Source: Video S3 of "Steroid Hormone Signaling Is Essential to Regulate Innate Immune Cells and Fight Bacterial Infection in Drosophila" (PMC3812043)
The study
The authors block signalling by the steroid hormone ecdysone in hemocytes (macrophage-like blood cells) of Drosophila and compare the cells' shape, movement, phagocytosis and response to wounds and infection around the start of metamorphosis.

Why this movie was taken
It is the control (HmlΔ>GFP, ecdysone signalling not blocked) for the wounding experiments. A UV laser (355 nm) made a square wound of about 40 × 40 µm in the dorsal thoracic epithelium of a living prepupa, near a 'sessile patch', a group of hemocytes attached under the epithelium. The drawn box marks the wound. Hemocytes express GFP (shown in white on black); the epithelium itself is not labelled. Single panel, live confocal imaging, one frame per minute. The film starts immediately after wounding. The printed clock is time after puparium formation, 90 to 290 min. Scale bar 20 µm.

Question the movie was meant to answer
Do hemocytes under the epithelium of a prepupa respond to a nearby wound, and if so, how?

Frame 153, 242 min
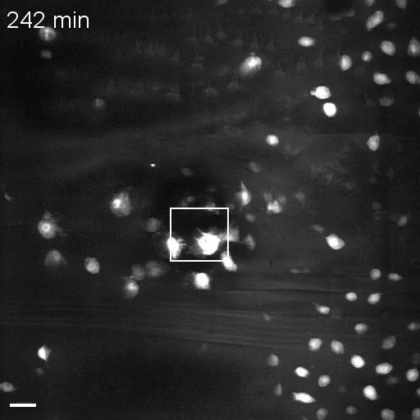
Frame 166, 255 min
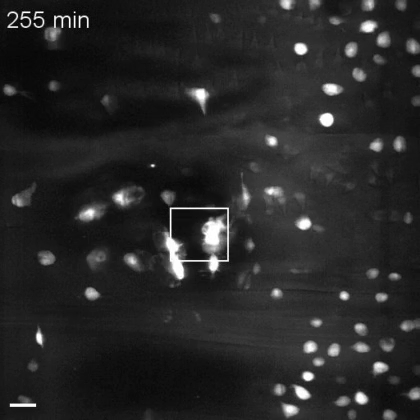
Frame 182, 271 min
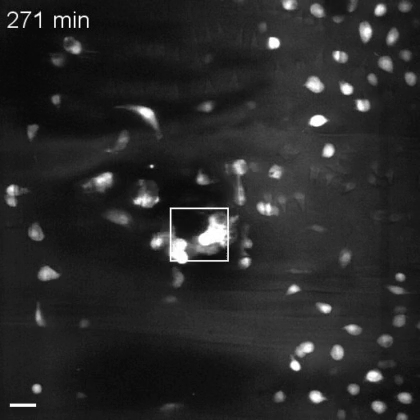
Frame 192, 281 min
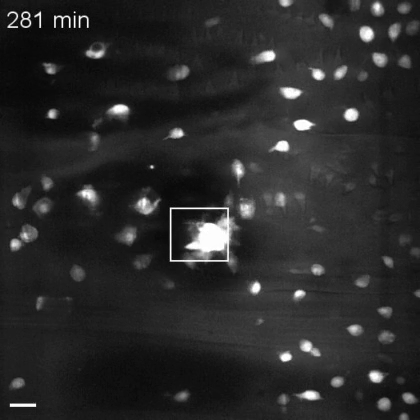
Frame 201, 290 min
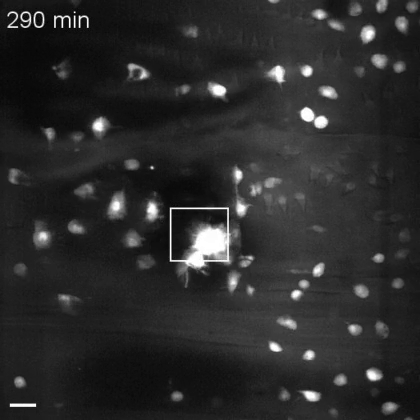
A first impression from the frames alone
Late long-range convergence coincides with cluster formation, raising the possibility of swarm-like relay from the hemocytes themselves. Seen: hemocytes occupy the wound by about 242 min and join into a compact mass by 278-281 min. Over the same period, previously sparse tissue on the far flank and beyond the wound gains many cells, and several move wound-ward. The summary's tracking gives weak early approach but stronger approach after 250 min, including at 100-150 µm. Established knowledge: vertebrate neutrophils can swarm because arriving cells release attractant. Inference: a hemocyte-derived second signal could extend the response. Rising developmental motility, a slowly spreading wound cue, or the apparent focus change between 250 and 255 min could give the same pattern.

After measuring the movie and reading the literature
Distant blood cells approach the wound late
About three hours after a small laser wound in one fly prepupa, blood cells more than 100 µm away begin moving faster toward it (22 of 61 came clearly nearer, 2 went away), but whether cells already at the wound are calling them was not tested.

The tests that would decide the question cannot be run: there is one competent wound, no removal of first arrivals, and no unwounded film past 240 min. What follows describes one animal.

The late approach is real. Of cells starting at least 100 µm away, 22 of 61 came more than 15 µm nearer at 255-290 min and 2 went away; the window before gave 11 and 4 of 64. Most of the 22 came from the right (9 of 21) and above (7 of 20), with 3 of 11 below and 3 of 9 on the left. Mean woundward speed reached 0.60 µm/min at 269-290, or 0.42 once common leftward drift is removed. A focus change at 252-255 min reveals some new cells, so part of the reported filling is optical, but cells tracked since about 240 min show the same rise.

A tie to the cluster is not established. With drift removed, distant bias grows gradually from 0.05 to 0.21 before the last window, and path speed climbs through the whole film from 0.56 to 1.27 µm/min. Fast cells are about equally well aimed from 242 min on, without improving as the mass compacts. These favour rising, ecdysone-dependent competence meeting a lasting cue. This is inference.

Several measurements go the other way. The unwounded film speeds up only from 0.48 to 0.56 µm/min by 240 min. Early distant bias comes from the right-hand stripe, where dispersal confounds it; cells elsewhere turn woundward only as the wound fills, though on 6 to 8 tracks. Hemocytes were in or beside the wound from about 126 min, so early bias cannot rule out a relay. An unwounded film also shows apparent convergence on an arbitrary point, so such indices are weak evidence in single films, in both directions.

The source paper already shows long tracks from the stripe in this movie, directed migration at 160-240 min, steepening recruitment to 150 min after wounding, and more recruitment in older prepupae. It does not discuss the last 50 minutes or a relay in the passages read. In older pupal wings, Weavers and colleagues found one outward wave and no second; their diffusion rate alone would not delay a response at 150 µm to three hours.

What is left as new is the measured late rise in one animal. Its cause is untested. I put a hemocyte relay at about one in ten, and rate the finding as mostly an extension of what the paper reports.

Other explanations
(1) Hemocyte-derived relay, about 12%. For: strongest distant approach (269-290) overlaps compaction (278-281); cells away from the right stripe turn woundward only as the wound fills (6-8 tracks). Early bias does not exclude it: a dim cell crosses the box from about 126 min and bright cells sit at its edge by 171, so hemocytes were near the wound before any distant bias. Against: rise is graded; filling slows rather than accelerates (0.00 to 0.35 in 210-246, 0.35 to 0.46 in 246-288; area saturates, weak); pupal-wing analysis found one wave.
(2) Slow, lasting or renewed epithelial cue, about 15%. For: distant bias late. Against: at 200 µm²/min with 30 min release the peak passes 150 µm about 28 min after release (r²/4D, my arithmetic), not at 180 min; stage and tissue differ. No orderly outward front in distance-time bins.
(3) Dispersal of the right-hand stripe into empty tissue, about 13% as main cause, a likely contributor. For: distant drift -0.44 µm/min in x late; raw centre left of the wound. Against: 0.42 of 0.60 remains after drift removal; 7 of 20 cells above approached, 1 receded.
(4) Focus or tracking artefact, under 5% for the rise; real for part of the newly visible cells. S1 gives a ratio of 0.33-0.35 to an arbitrary centre at 205-245 min without a wound (n=42, 17 steps), so one film's index is weak evidence.

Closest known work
Nearest: PMC3812043 (source, opened; passages read): same movie, long-range, age- and ecdysone-dependent recruitment. New here is only the measured late rise in distant approach at 269-290 min, in one animal.
PMC4985561 (Weavers 2016, opened; passages): pupal wing 16-20 h APF; one outward wave, margin cue for 30 min at 200 µm²/min, no evidence for a second wave. Older stage, immediate response.
PMC12254109 (opened; passages): epithelial Mcr proposed as slow attractant, 100-300 µm²/min.
PMC11856899 (opened; passages): butterfly pupal wing, long-range hemocyte migration and clusters over hours; no relay passage found.
PMC3863427 (opened; passages): ecdysone activates hemocyte motility; no relay.
PMC4194352 (review, opened; passages): pupal wound signals uncharacterised; no relay passage found.
PMC7372224 (abstract only): vertebrate neutrophil swarming, the kind of relay proposed.

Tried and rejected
My first argument against a relay, that distant bias began before any cell had entered the wound, was withdrawn: a dim cell crosses the box from about 126 min, below the brightness threshold used first. Virtual-centre map: at 242-290, 17% of other centres score above the wound. Hinge dating: minimum too flat. Within-track comparison across 240 min: 38 tracks, 0.13 to 0.33 µm/min while speed went 0.70 to 0.80; not matched for distance. Distance-time table: too few cells per bin. Debris spot as drift anchor failed because cells cross the window; background registration used. Automatic tracks were overlaid for the ten largest late approaches only. Searches found no report of hemocyte relay at Drosophila wounds; the search covers titles and abstracts only.

